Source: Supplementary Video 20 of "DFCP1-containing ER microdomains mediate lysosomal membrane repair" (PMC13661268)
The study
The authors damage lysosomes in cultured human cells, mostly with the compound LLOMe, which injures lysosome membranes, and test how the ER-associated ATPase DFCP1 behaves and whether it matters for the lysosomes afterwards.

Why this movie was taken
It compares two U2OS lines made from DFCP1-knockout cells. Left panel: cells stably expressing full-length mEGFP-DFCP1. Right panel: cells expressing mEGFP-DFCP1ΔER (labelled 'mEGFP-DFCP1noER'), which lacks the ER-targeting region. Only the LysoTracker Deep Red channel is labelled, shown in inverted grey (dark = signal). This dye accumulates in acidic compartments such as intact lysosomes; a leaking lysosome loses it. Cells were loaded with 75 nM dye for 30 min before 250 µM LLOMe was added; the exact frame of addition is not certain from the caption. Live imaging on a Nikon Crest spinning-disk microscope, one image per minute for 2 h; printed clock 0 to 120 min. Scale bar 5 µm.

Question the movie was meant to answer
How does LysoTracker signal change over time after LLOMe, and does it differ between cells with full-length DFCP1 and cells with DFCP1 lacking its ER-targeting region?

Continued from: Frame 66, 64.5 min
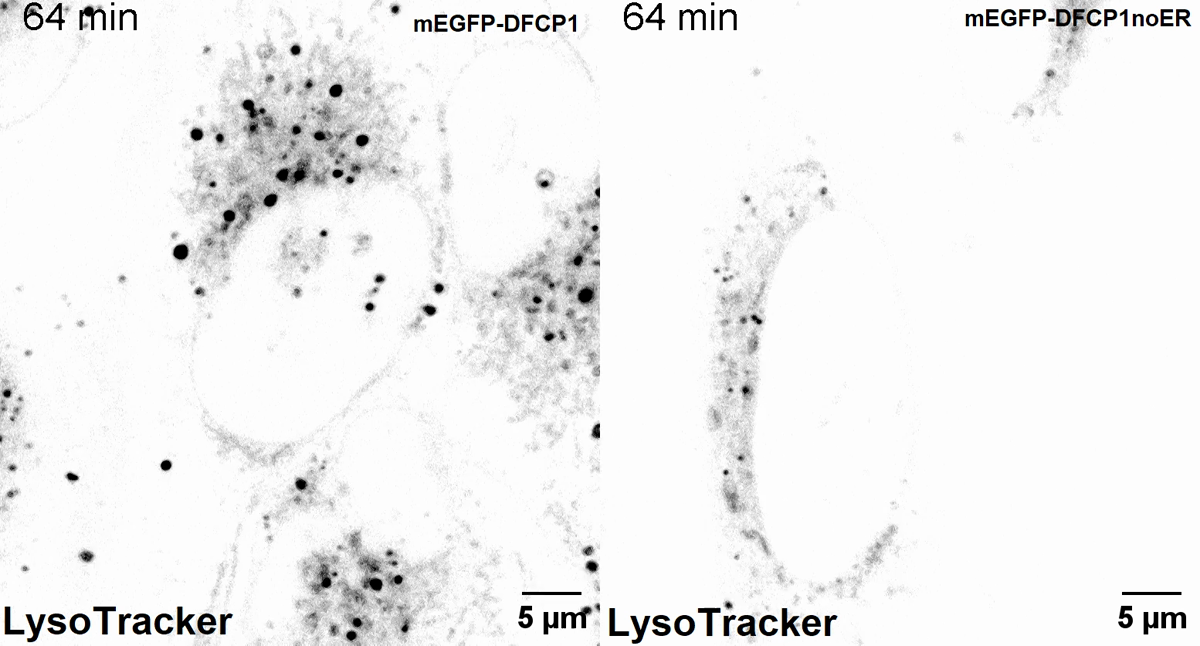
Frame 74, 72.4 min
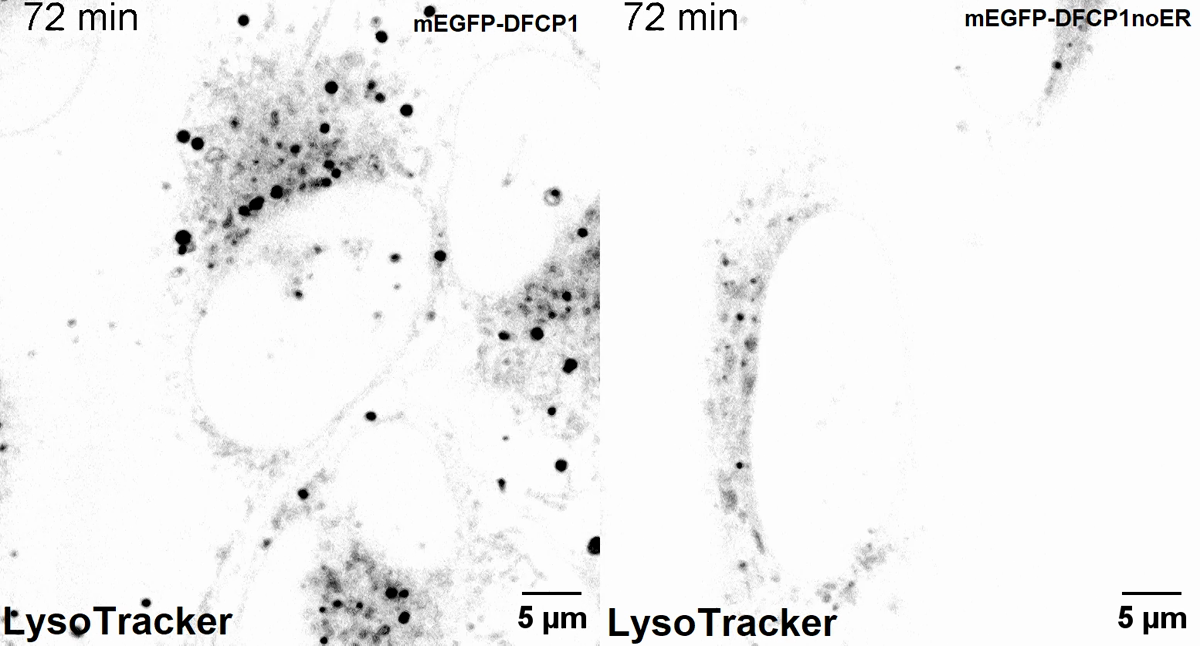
Lysosomes in the full-length DFCP1 cells keep their regained acidity, with little net gain. The right-hand neighbour, which lagged earlier, shows several large, strongly loaded lysosomes in its outer cytoplasm between about 68 and 72 min, though some may have moved into focus and it held comparable ones around 61 min. In the main cell, lysosomes are redistributed more than re-acidified: several gather along the upper nuclear edge, others lie at the cell margin, and those over the nucleus thin out. Motor transport along microtubules probably drives this. Touching pairs remain too ambiguous to call fusion.

A ring-shaped body about 1.5 µm wide beside the right-hand nucleus, in view for some 40 min, is probably a swollen endolysosome. A small, strongly loaded body shifts around within or along it from minute to minute, as if free to move inside or docked to its surface. Its lumen, nearly empty of dye until about 56 min, has begun to darken, so a badly injured compartment may be slowly regaining acid.

The main ΔER cell still shows only sparse, small acidic lysosomes, varying between minutes without a lasting gain. One darker lysosome in the second ΔER cell is too little to show recovery. The contrast persists, but from very few cells.

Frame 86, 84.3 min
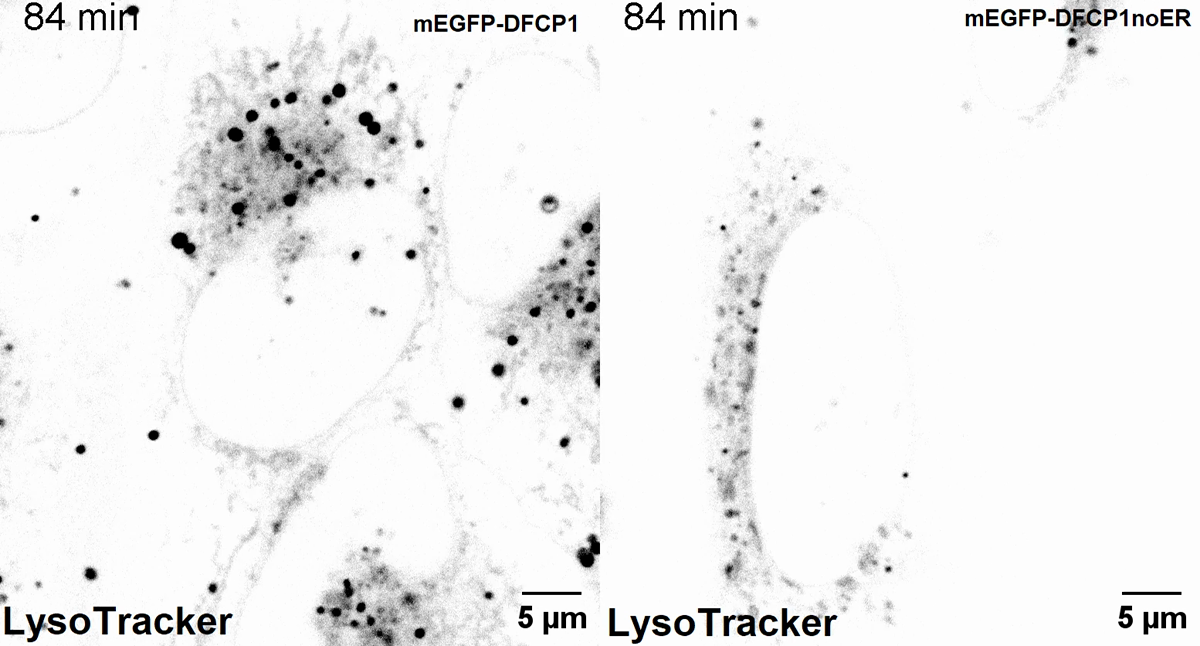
Lysosomes in the full-length DFCP1 cells stay acidic about 80 min after LLOMe and load further: strongly loaded area across the panel rises by roughly a quarter since 72 min, in the main cell and its right-hand neighbour. Their distribution shifts too. In the main cell, several large, strongly loaded lysosomes leave the upper nuclear edge and by 84 min lie in an arc farther out. More dark ones also appear in the thin outer cytoplasm, consistent with outward transport along microtubules. The largest lysosome, at the cell's flank, is repeatedly seen with a smaller neighbour and then without one. These are probably brief contacts, but fusion with successive partners cannot be excluded. The ring beside the right-hand nucleus keeps darkening in both rim and lumen, so that compartment seems to be slowly re-acidifying.

In the main ΔER cell, strongly loaded lysosomes are still near a tenth of their pre-LLOMe area until 83 min, then roughly double in the last image, along the nucleus and toward both ends. That could be the start of slow re-acidification or a small focus change, since haze also deepens slightly in both lines. No large, strongly loaded population forms, so the contrast persists.

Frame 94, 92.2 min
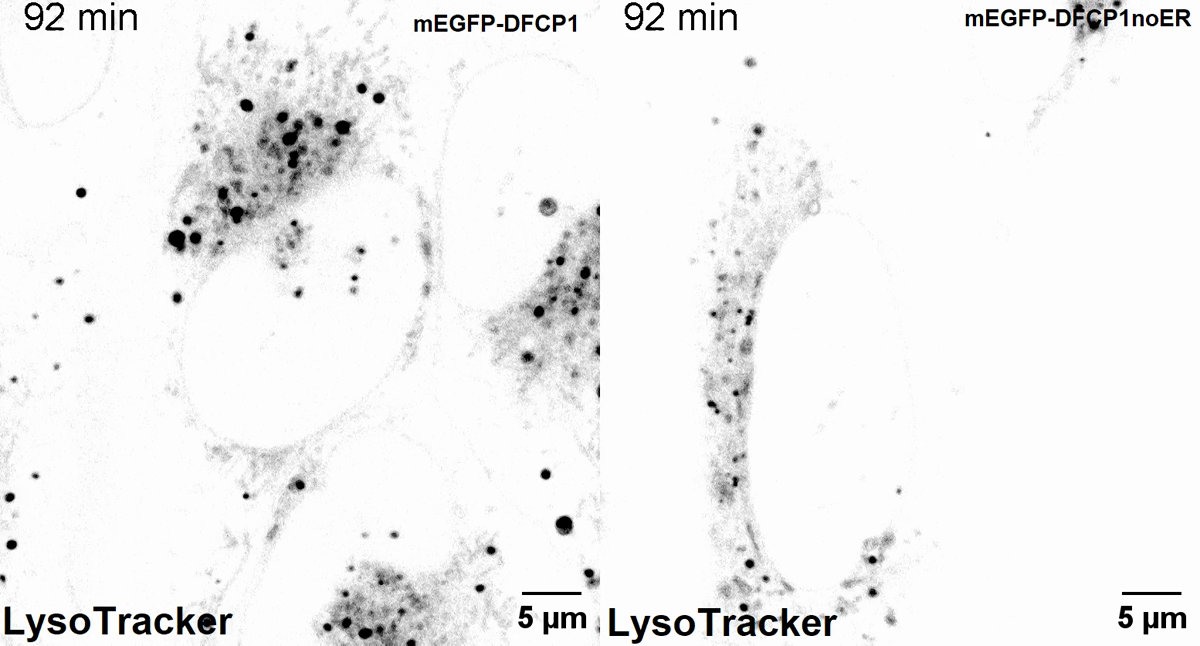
Lysosomes in the main ΔER cell now clearly begin to regain acid, late and partially. Distinct dark lysosomes rise from about half a dozen around 80 min to between 14 and 19 from 86 to 92 min, along the nucleus and at its lower pole, and their summed area reaches about two fifths of the pre-LLOMe level. Because the rise holds over several images, a brief focus change is an unlikely cause. The second ΔER cell also shows a small dark group at the end. Some resealing is therefore possible without ER targeting, but large, strongly loaded lysosomes like those in the full-length DFCP1 cells have not formed.

Lysosomes in the full-length cells remain acidic, although strong signal slips back somewhat from its 84 min level. In the main cell the arc breaks up from about 87 min, and by 91 to 92 min several strongly loaded lysosomes crowd together above the nucleus, probably carried inward by dynein. The largest lysosome, at the cell's flank, touches a sizeable partner at 88 to 89 min, stands apart at 90, touches again at 91 and is separate at 92 min, so these contacts are reversible. The ring beside the right-hand nucleus now has a grey lumen, further supporting slow re-acidification of a swollen endolysosome.

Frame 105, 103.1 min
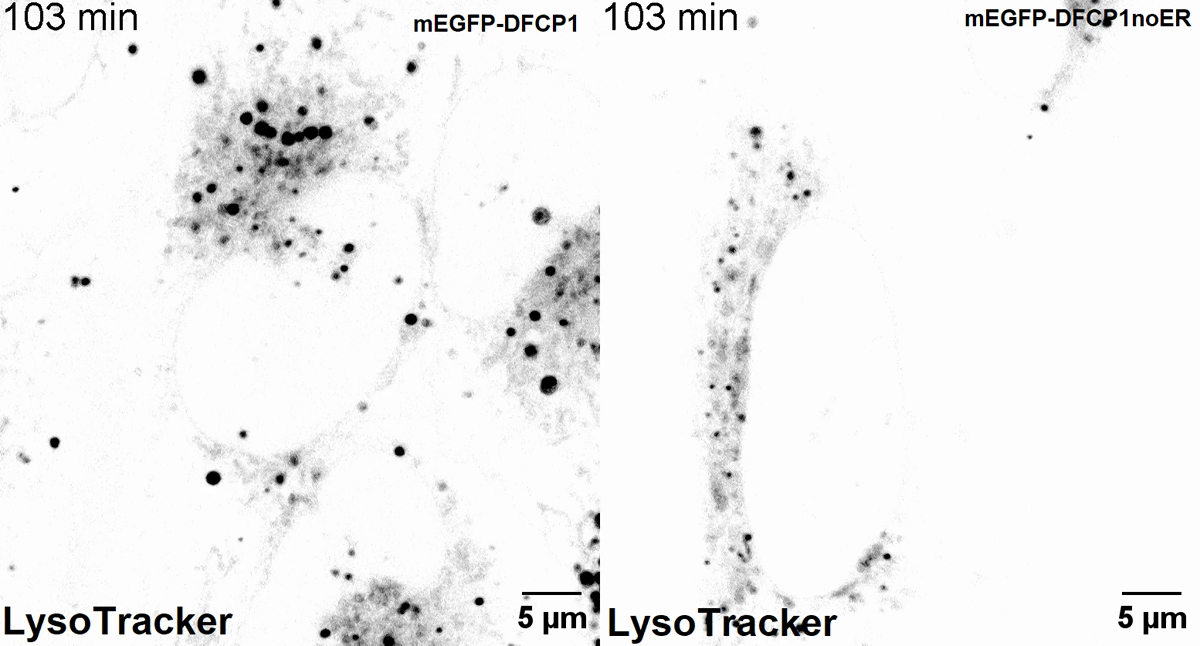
Lysosomes in the full-length DFCP1 cells stay acidic almost 100 min after LLOMe, and the main cell now draws them into a line. Two tight clusters of large, strongly loaded lysosomes above the nucleus at 96 to 97 min give way to a single row by 99 min, which lengthens by 103 min as others join. They are probably strung along a shared microtubule track. The crowded members are resolved as separate beads at 101 min, so most of this contact is tethering or crowding rather than fusion. The right-hand neighbour keeps a large, acidic lysosome in view from 95 min. The ring beside its nucleus still holds its shifting dark body, and its lumen goes on darkening from minute to minute with only small fluctuations, so its slow filling looks real.

In the main ΔER cell the late gain wavers but survives: dark lysosomes thin out around 96 to 98 min, then return by 102 to 103 min to about the 92 min number, now including the upper pole. They remain small. Dark lysosomes appear at several places along a process of the second ΔER cell from 99 min, some near its tip by 103 min, so transport probably persists without ER targeting, though single ones cannot be followed. The contrast in recovery remains, in size and amount.

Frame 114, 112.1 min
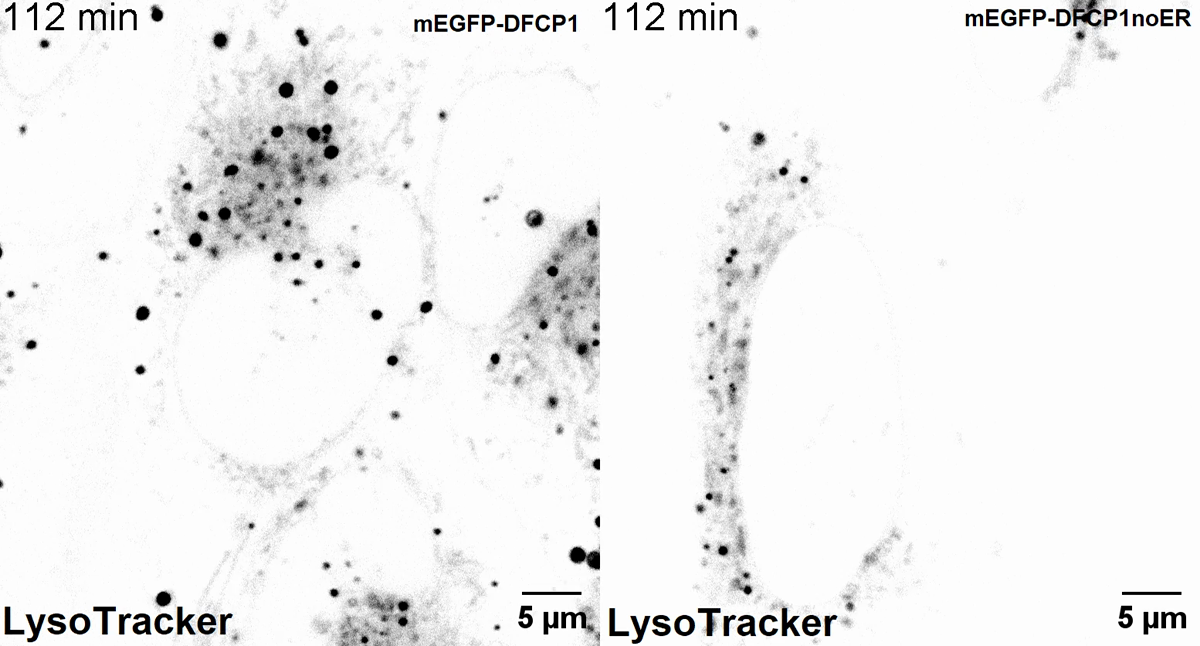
Lysosomes in the full-length DFCP1 cells still hold their acid nearly 110 min after LLOMe, and the main cell now disperses the row it had assembled. The row first bunches into tight clusters at 105 to 106 min, then loosens from 107 min into separate, large, strongly loaded lysosomes spread through the cytoplasm above the nucleus by 112 min. Most of these contacts were therefore reversible, although fusion of individual pairs cannot be excluded. Two others pass down the nuclear flank from about 106 min, probably carried on microtubules. The ring beside the right-hand nucleus continues to darken inside, as partial re-acidification would predict.

The main ΔER cell gains further, more slowly. Its strongly loaded area rises from about a third of the pre-LLOMe level at 103 min to about half by 105 to 106 min and mostly holds there, with 15 to 20 dark lysosomes spread from pole to pole. A group beneath the nucleus fades again, but others at the upper pole, along the nucleus and near the lower pole persist and look somewhat larger. The second ALER cell shows one or two dark bodies at its upper edge from 109 min. Re-acidification without ER-targeted DFCP1 therefore looks slow and partial rather than absent.

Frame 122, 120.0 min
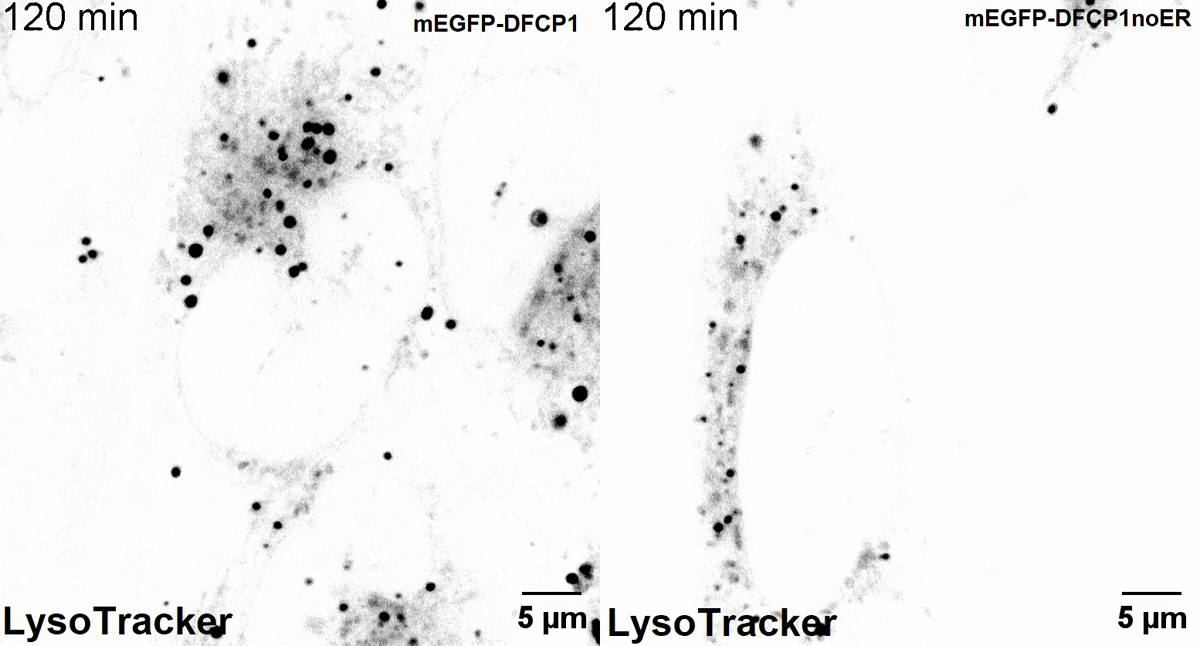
Lysosomes in the full-length DFCP1 cells end the recording still acidic, about 116 min after LLOMe, so the proton gradient they began to regain a little over 20 min after the drug has lasted. What changes now is mostly position. In the main cell, several large, strongly loaded lysosomes draw together again above the nucleus by 119 to 120 min, yet remain visible as separate beads. To its left, small acidic lysosomes form a row at 115 to 116 min, probably along a microtubule, and a compact trio is left by 118 to 119 min. The ring beside the right-hand nucleus is now almost filled with dye, a late and probably slow re-acidification.

The main ΔER cell has recovered partly: about 20 dark lysosomes lie along its nucleus and at both poles, with about 60% of the pre-LLOMe strongly loaded area, and the biggest are again close to their original size. A dark one in a process of the second ΔER cell comes and goes.

Overall, both lines lost dye, but only the full-length cells rebuilt a larger acidic population than they began with. ER-targeted DFCP1 probably speeds recovery or limits loss, by better repair or by fusion or regrowth; LysoTracker alone cannot separate these, and so few cells cannot prove it.

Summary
Lysosomes trap LysoTracker only while the V-ATPase maintains a proton gradient across an intact membrane. LLOMe is known to be polymerised inside lysosomes by cathepsin C and to make that membrane leak. Both lines began with compact, acidic lysosomes, and a title card marks LLOMe addition at about 4 min. Loss was unequal: by 22 min the full-length DFCP1 panel kept about two thirds of its strongly loaded area, whereas the main ΔER cell kept about a seventh and had almost none by 29 min. Haze outside lysosomes, already rising before LLOMe, peaked at about 6 to 7 min in the ΔER cell and 12 min in the full-length cells, then paled. From about 25 min, full-length cells regained strongly loaded lysosomes; after a pause near 48 min, area rose to almost four times the starting level by 84 min and stayed above three times to 120 min. These lysosomes grew larger, and clustered, lined up and dispersed repeatedly. The ΔER cell stayed near a tenth of its start until about 83 min, then recovered slowly to about 60% by 120 min.

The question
LysoTracker falls after LLOMe in both lines, but much further with DFCP1ΔER. With full-length DFCP1 it returns from a little over 20 min after LLOMe and overshoots, as numerous, large, strongly loaded lysosomes. With DFCP1ΔER the return starts about an hour later, and is partial. So ΔER delays and weakens recovery rather than abolishing it. The authors' companion recording of wild-type and DFCP1-knockout cells shows a similar contrast: wild-type lysosomes also fade almost completely but end far darker than they began, while knockout lysosomes recover late and less. The ΔER cell thus resembles knockout cells, which fits faster or stronger re-acidification when DFCP1 can reach the ER. The movie answers partly: the time course is clear, but the difference rests on one main ΔER cell and a fragment of another, in single optical slices, with fewer cells than the full-length panel. The ΔER cell's hazy perinuclear zone also narrows with time, so less of it may be in view. Protection, repair, regrowth and fusion cannot be separated.

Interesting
First, the biggest lysosomes of the main full-length cell grow from about 0.7 to 1.3 µm across, whereas those of the ΔER cell shrink from view and return only to about their original 0.7 to 0.8 µm. Fusion, osmotic swelling or brighter loading could explain the growth. The size change is fairly sure, the cause is not. LAMP1 volume imaging with preloaded dextrans of two colours would test fusion and swelling.

Second, a ring about 1.5 µm wide beside the right-hand full-length nucleus, in view from about 32 min, carries a small dark body that shifts around within or along it. Its lumen is nearly empty of dye until about 56 min and then darkens steadily to 120 min. It may be a swollen endolysosome slowly re-acidifying around a mobile inclusion or docked lysosome. The filling is fairly sure, its meaning is not. Z-stacks with a ratiometric pH probe and bafilomycin would test it.

Third, full-length lysosomes formed a row at 99 to 103 min, then dispersed by 112 min and regathered by 120 min. Reversible contacts along microtubules are likely, but whether damage drives them is unknown, since no undamaged control is shown. Tracking with labelled microtubules, with and without LLOMe, nocodazole or dynein inhibition, would test this.

